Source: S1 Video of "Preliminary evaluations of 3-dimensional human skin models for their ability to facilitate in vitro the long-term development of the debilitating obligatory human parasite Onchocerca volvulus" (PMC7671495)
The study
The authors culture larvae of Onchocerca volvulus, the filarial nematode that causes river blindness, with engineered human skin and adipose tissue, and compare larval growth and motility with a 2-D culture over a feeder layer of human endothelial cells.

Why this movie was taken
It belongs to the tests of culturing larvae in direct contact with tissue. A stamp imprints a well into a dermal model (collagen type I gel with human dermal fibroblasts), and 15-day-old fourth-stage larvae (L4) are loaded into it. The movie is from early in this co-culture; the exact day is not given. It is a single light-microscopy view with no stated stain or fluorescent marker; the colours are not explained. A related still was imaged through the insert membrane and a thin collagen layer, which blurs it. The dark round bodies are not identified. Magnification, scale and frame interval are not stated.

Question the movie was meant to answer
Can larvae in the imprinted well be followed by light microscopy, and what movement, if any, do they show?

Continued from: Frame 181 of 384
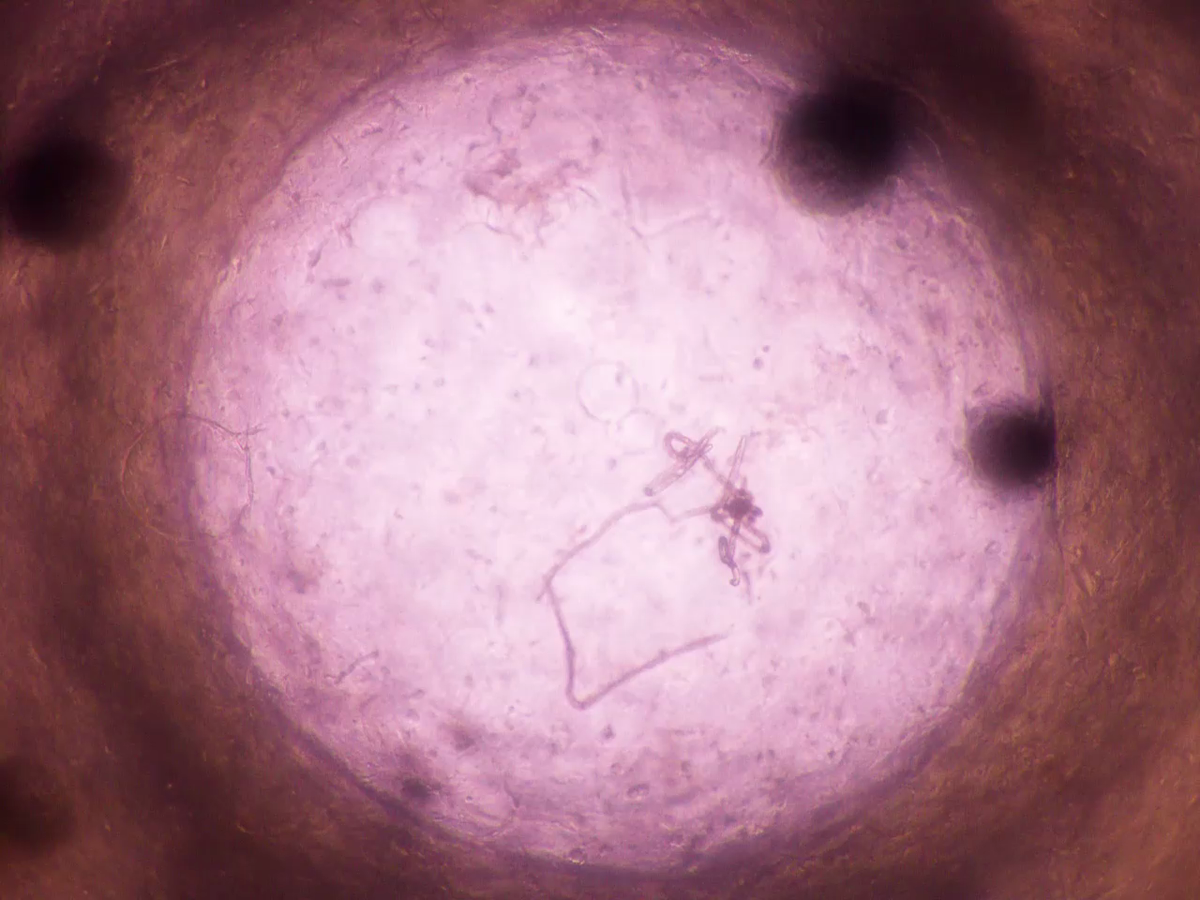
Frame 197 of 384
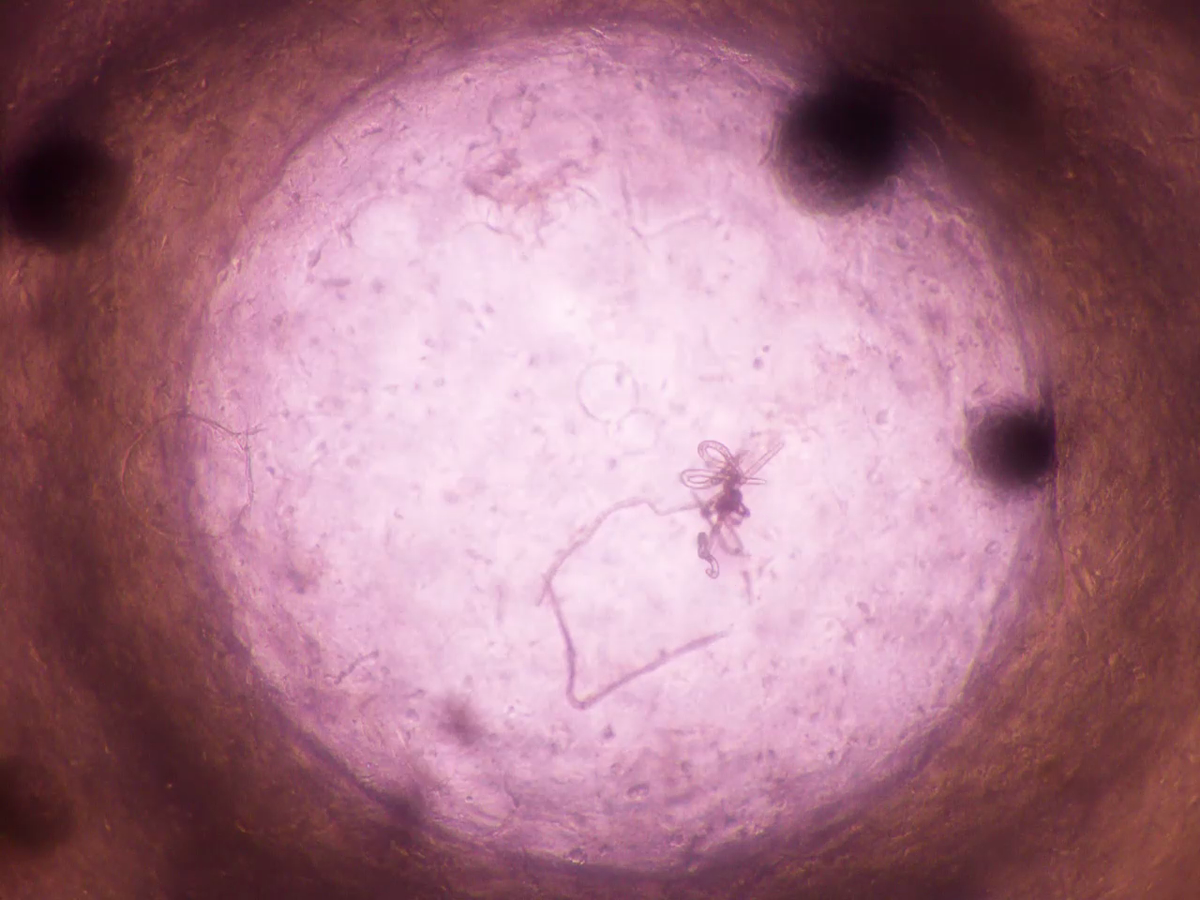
The active larva gathers its tangle back together: the trailing upper loops swing in as their narrow link shortens, and by the end they sit directly against the dense coil. Body-wall bending probably winds the linking length into the coil. The coil edges back toward the outlying strand, partly undoing the earlier displacement, so movement still alternates rather than making steady headway. The loops come in over several successive recorded images, so this is a progressive withdrawal rather than one jump.

The loops round into smooth, petal-like hairpins, as expected of flexible living bodies, although an empty cuticle can also flex. The second, out-of-focus group near the rim pushes out toward the well centre late in the interval, more evidence that larvae are active there as well.

The lower limb keeps a hooked tip and swings away from the stationary short piece. The strand slides back slightly with its kink intact, so it probably transmits a push as well as a pull. The sharply bent larva hardly moves.

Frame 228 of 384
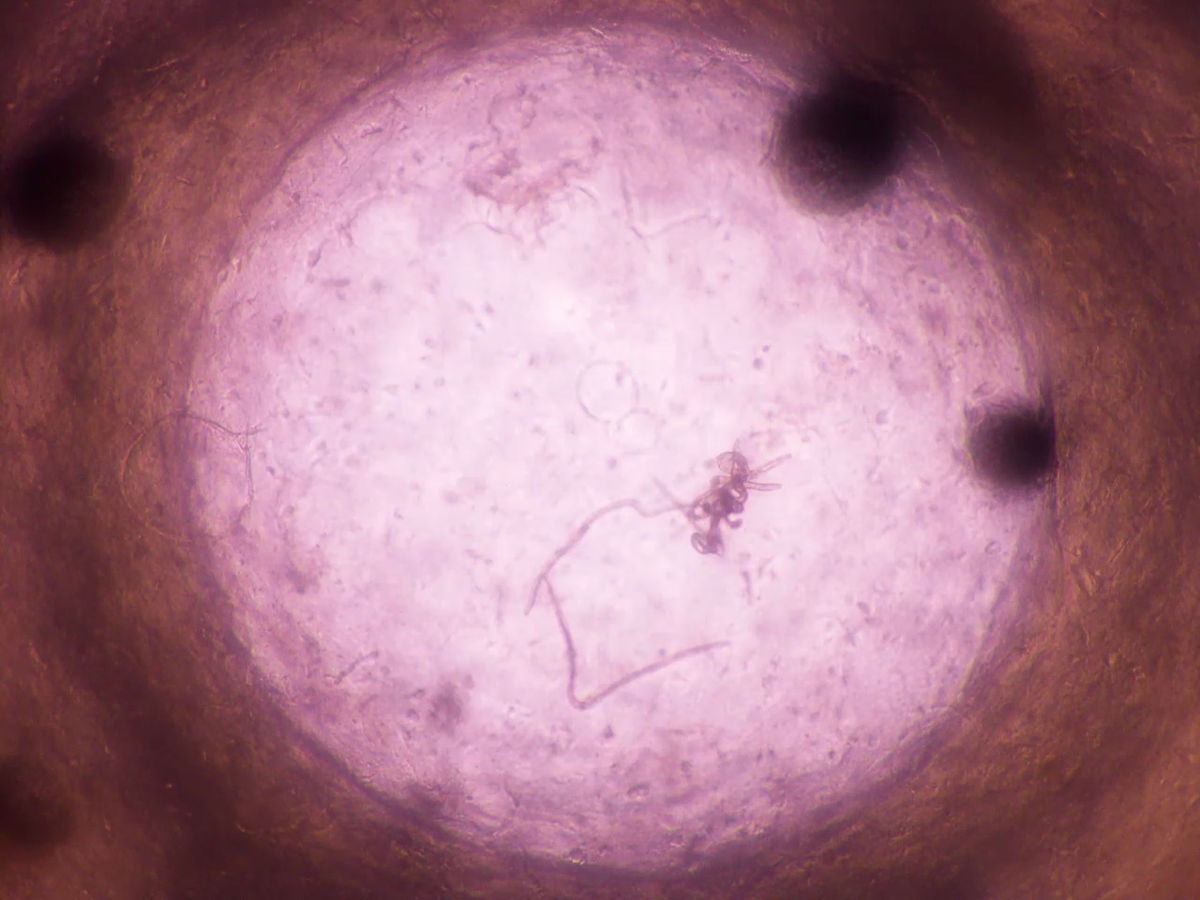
The active larva winds its tangle tighter. The petal-like hairpins shorten early and are drawn in until only a small ring remains at the top, while the hooked lower limb curls up into a tight loop clear of the stationary short piece. The coiling builds over many recorded images, which fits sustained, localised body-wall contraction. Loops that reel in this smoothly look like flexible living body; the straight, paired lengths on the far side hardly change, so they could be quiet larvae or shed cuticle.

A slender free end emerges beside the outlying strand, probably a head or tail left exposed as a loop was pulled through. The strand slides lengthwise away from the knot, and its free end passes farther beyond the bent larva's short arm, so the tangle is pushing it.

Near the rim the second, out-of-focus group stretches a blunt lobe into the well and then begins to draw it back, its strongest reshaping so far and much like the reach-and-withdraw of the tangle in focus.

The bent larva's elbow stays fixed, but its long arm bows slightly and its tip dips. Bending without any contact with the knot hints at weak muscle activity, though stirred fluid could do the same.

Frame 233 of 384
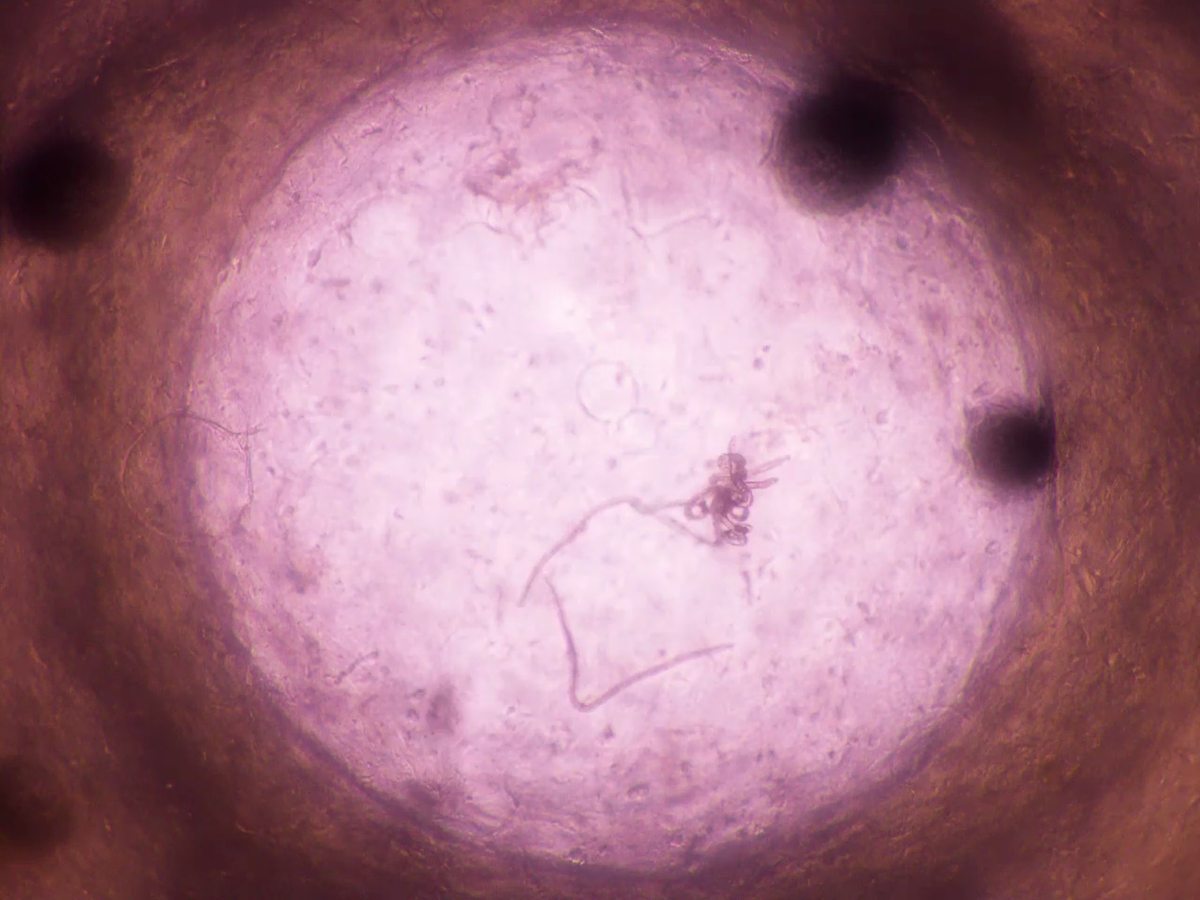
The active larva rearranges its coils again, redistributing body length within the tangle with almost no travel. Nearly all of it falls between two successive recorded images: the lower loop swings to the far side, small round loops open toward the outlying strand, and a longer straight length now runs from the lower knot to the strand's bend. It may be the free end seen before, swung down and pushed farther out, but I cannot trace it across that step. Afterward the lower loops lengthen slightly, then fold in against the knot, a small change that fits continued body-wall contraction.

The strand's bend softens, and its free end shifts clear of the bent larva's short arm without carrying that arm along, so they are not firmly attached. The strand then stays nearly still while the loops fold, which fits passive displacement. The bent larva keeps its posture, but its elbow slips by about a quarter of its body width in the same step, so a light push from contact or stirred fluid is possible.

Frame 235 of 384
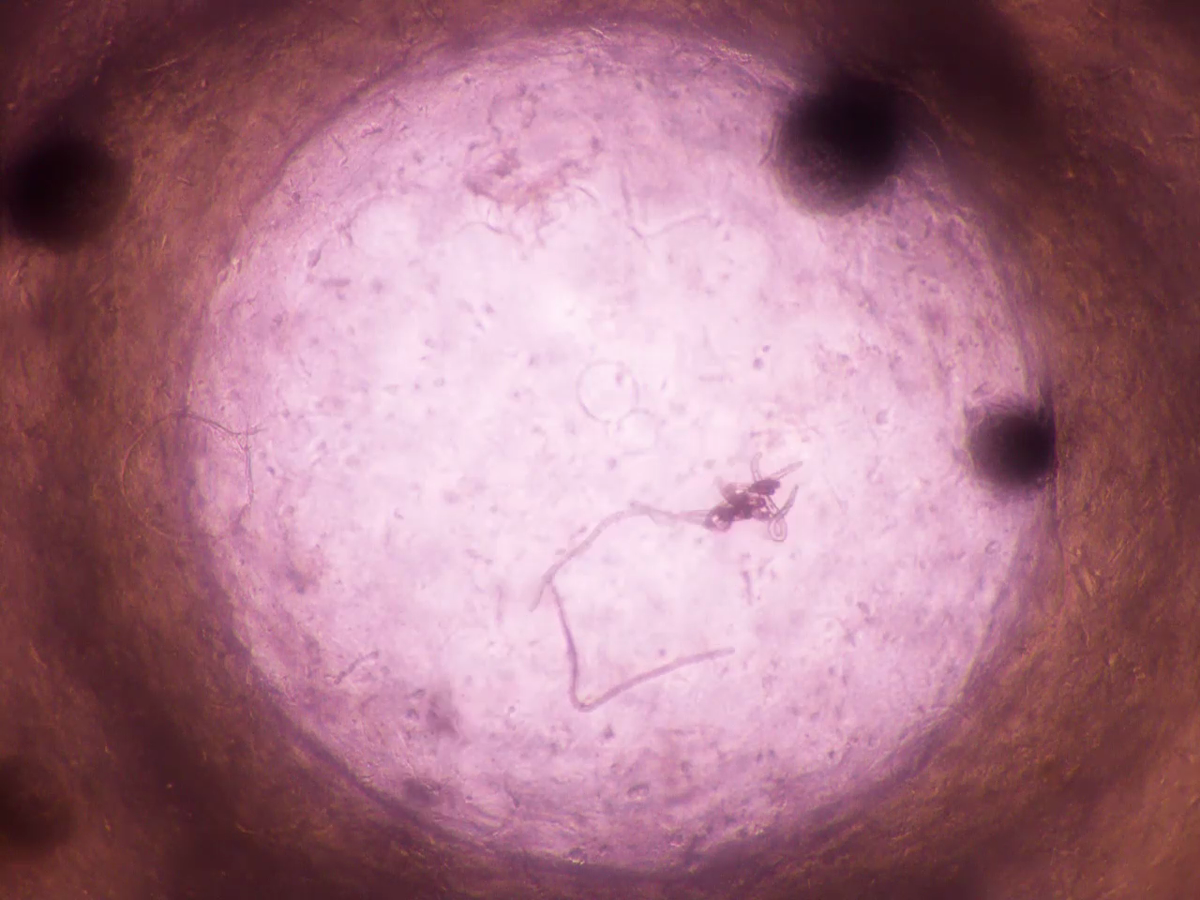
The active larva's tangle turns and stretches toward the side away from the outlying strand, so its coils are redistributed again with a small sideways shift. The upright stack of loops becomes an oblique, dense coil, with slender ends fanning out and a pale hairpin pushed out on the far side. Opposed body-wall contractions in different segments could twist the coil this way. This is one of the two largest changes of the tangle between successive recorded images, and the out-of-focus group near the rim also changes strongly, so either a burst of activity or a longer gap between images is possible and the speed cannot be read.

The strand slides the same way, and its free end now overlaps the bent larva's short-arm tip, as expected if the tangle hauls it. The straight length below it has swung up alongside, and a small tip projects where they meet. The strand's persistent "kink", which I read as a bend in one body, may therefore be partly two bodies overlapping. The bent larva keeps its elbow nearly fixed and barely moves despite the overlap, so there is still no sign of attachment.

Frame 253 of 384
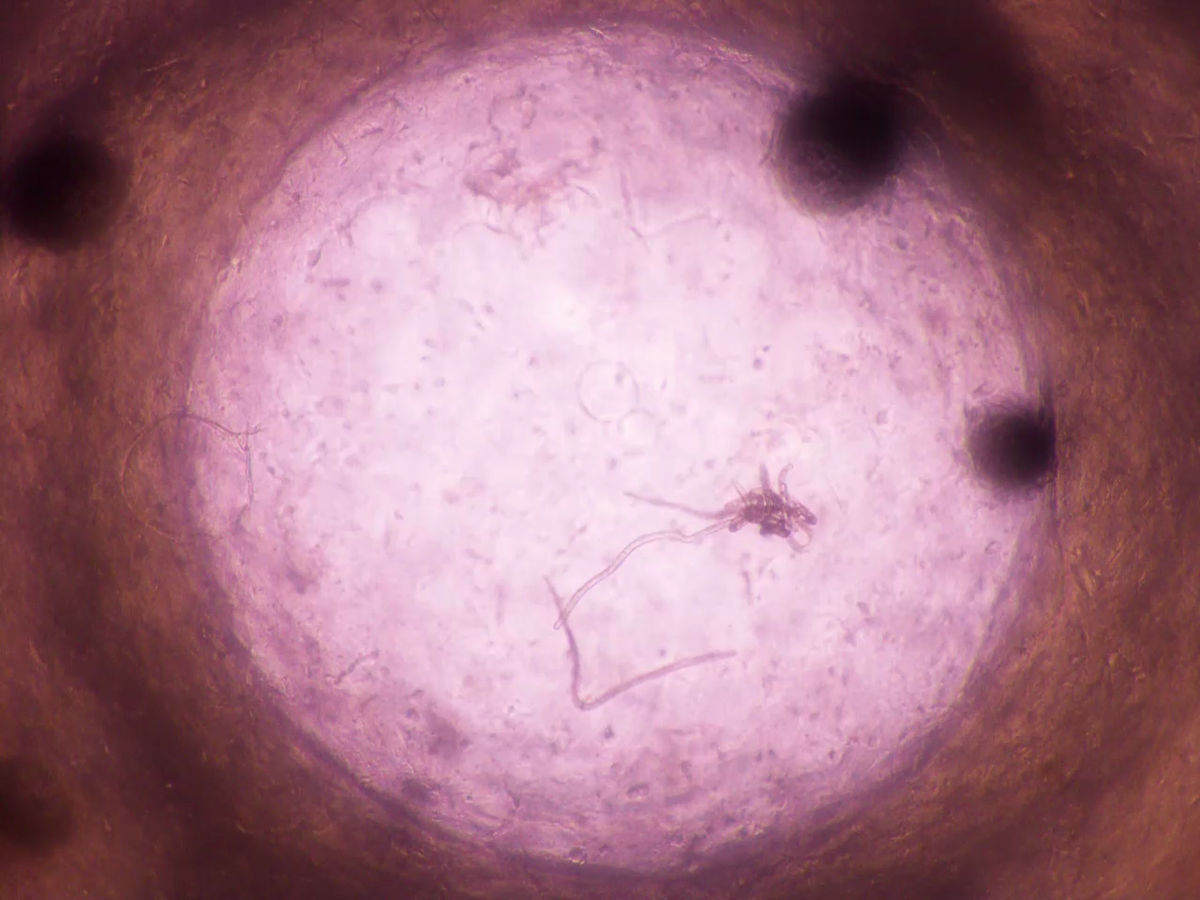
The active larva draws its oblique coil into a rounder, star-like ball with several short loops and ends radiating from it. Most of the reshaping comes midway, and then the knot nearly settles. Body-wall bending probably retracts some loops while pushing others out, and the tangle shifts only slightly farther from the bent larva.

A slender free end peels away from the outlying strand and finally stands well clear, so at least part of the strand's old "kink" was two bodies overlapping, as I suspected.

The strand is carried along with the knot, and its end slides down across the bent larva's short arm without dragging it, more evidence that they are not attached. As it comes into sharper focus, the strand shows two parallel edges around a pale, featureless interior. Motile larvae of this study look much the same when sharply focused, so the strand could be a quiet larva or a shed cuticle. The bent larva keeps its bend, but its long arm dips by about one body width and then partly swings back, away from any contact with the tangle.

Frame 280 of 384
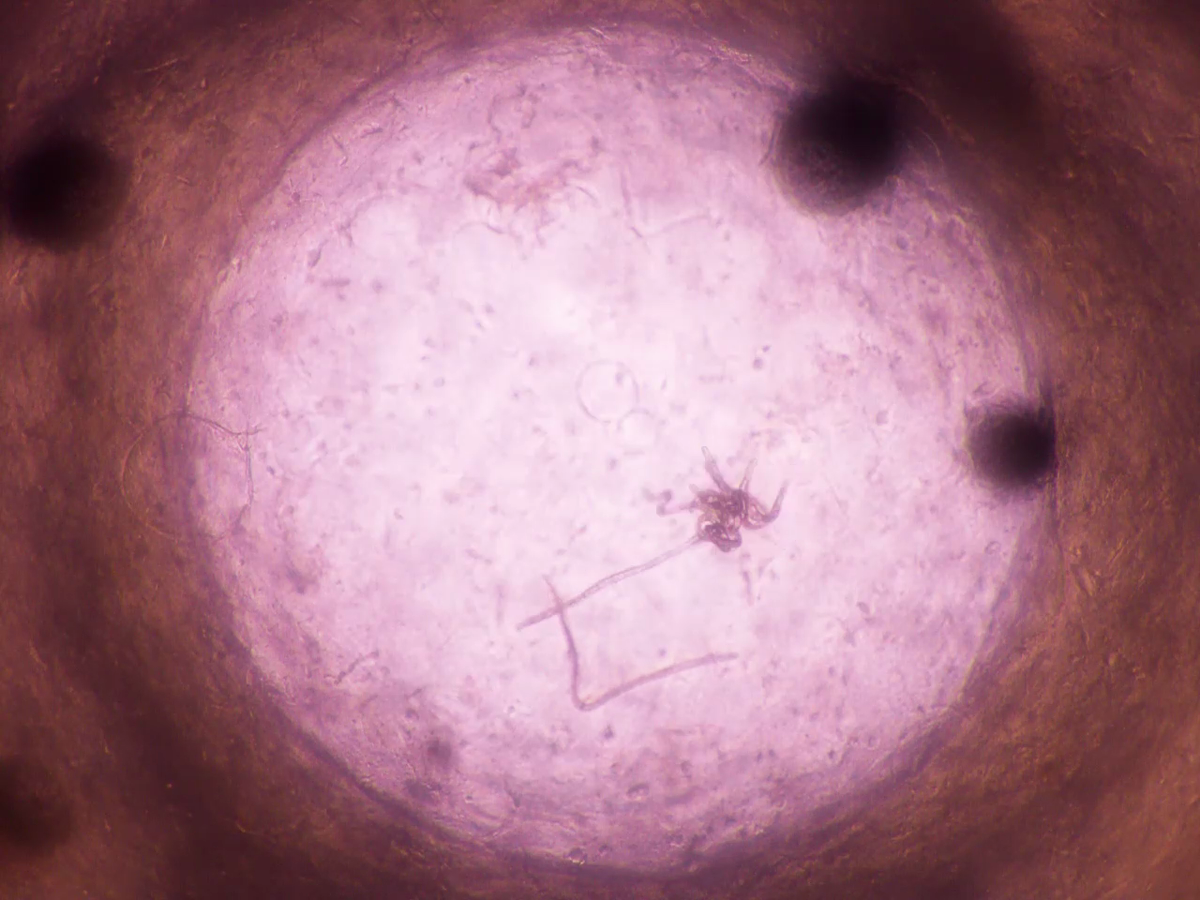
The active larva withdraws its slender free end while reopening loops elsewhere, so body-wall bending still redistributes length within the tangle. The free end first straightens, then thickens near its base as if folding, and finally curls into a small hook close to the knot. Loops fan out on the far side. The tangle stays nearly in place until late, then shifts back toward the bent larva over the last recorded images, undoing some of its earlier displacement.

The outlying strand gradually loses its bend before the knot shifts, then slides lengthwise well past the bent larva's short arm. Elastic recoil or rotation of its snagged end could straighten it, but weak muscle activity is possible. A limp, empty cuticle would be expected to buckle when pushed, and its interior now looks less hollow, so a sluggish larva seems at least as plausible as a shed cuticle.

The bent larva's long arm rises and dips by no more than a body width, out of step with the strand sliding across its short arm, again arguing against attachment.

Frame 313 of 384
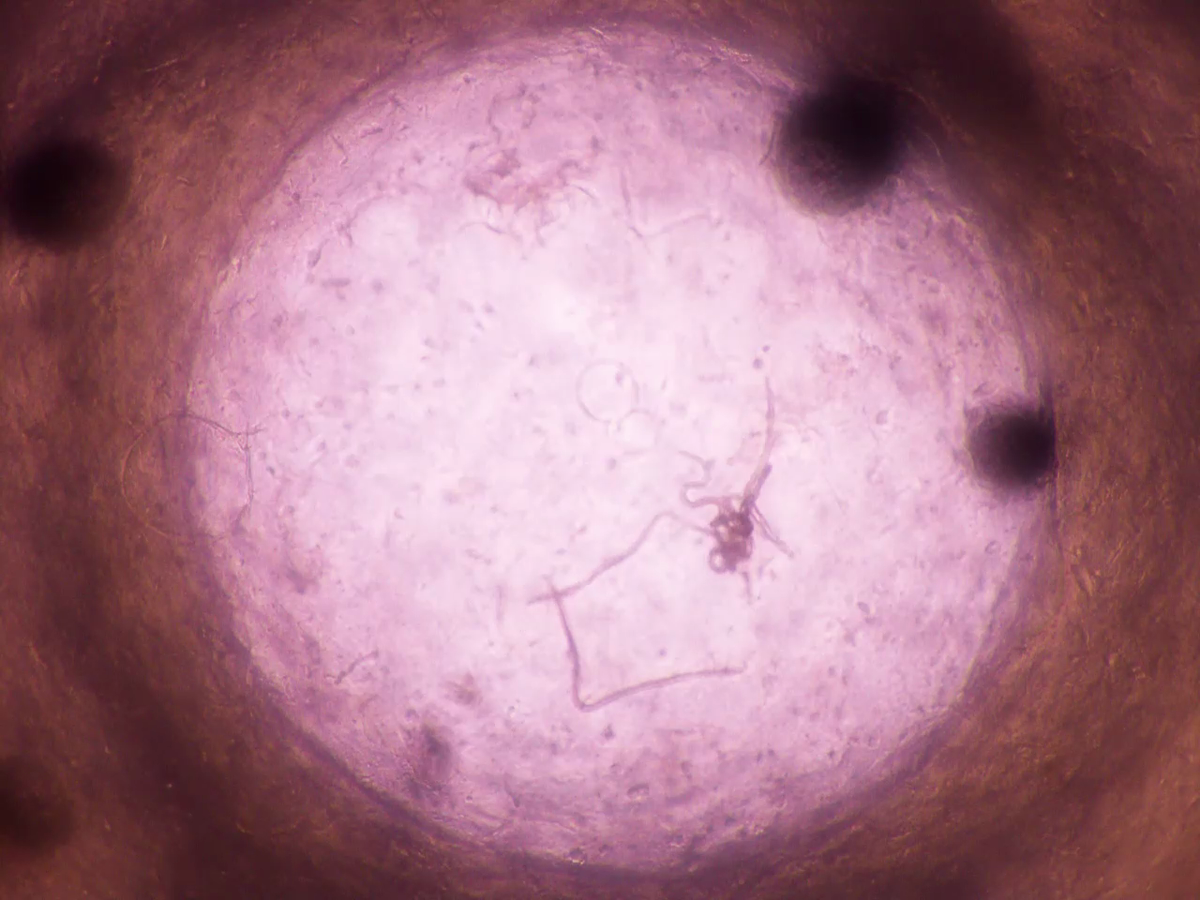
The active tangle sends out several slender lengths, with body-wall bending redistributing its coils rather than carrying it away. A long, pale length emerges opposite the outlying strand, then stays nearly straight; it could be a larva or be pushed out passively. The hooked free end is more convincing: it lengthens, opens into a loop and then carries changing S-bends, as expected of alternating dorsal and ventral contraction. With ends on the far side also curling and regrouping, more than one living larva seems likely, although folded loops can mimic free ends.

The strand first slides farther past the bent larva's short arm. As the knot turns and shifts, the strand then arches close to it and its free end withdraws. Shortening by bending could reflect the strand's own weak muscle activity, but a rotating attachment could also cause it.

The bent larva's elbow stays fixed while its long arm dips slightly, leaving weak contraction and stirred fluid unresolved.

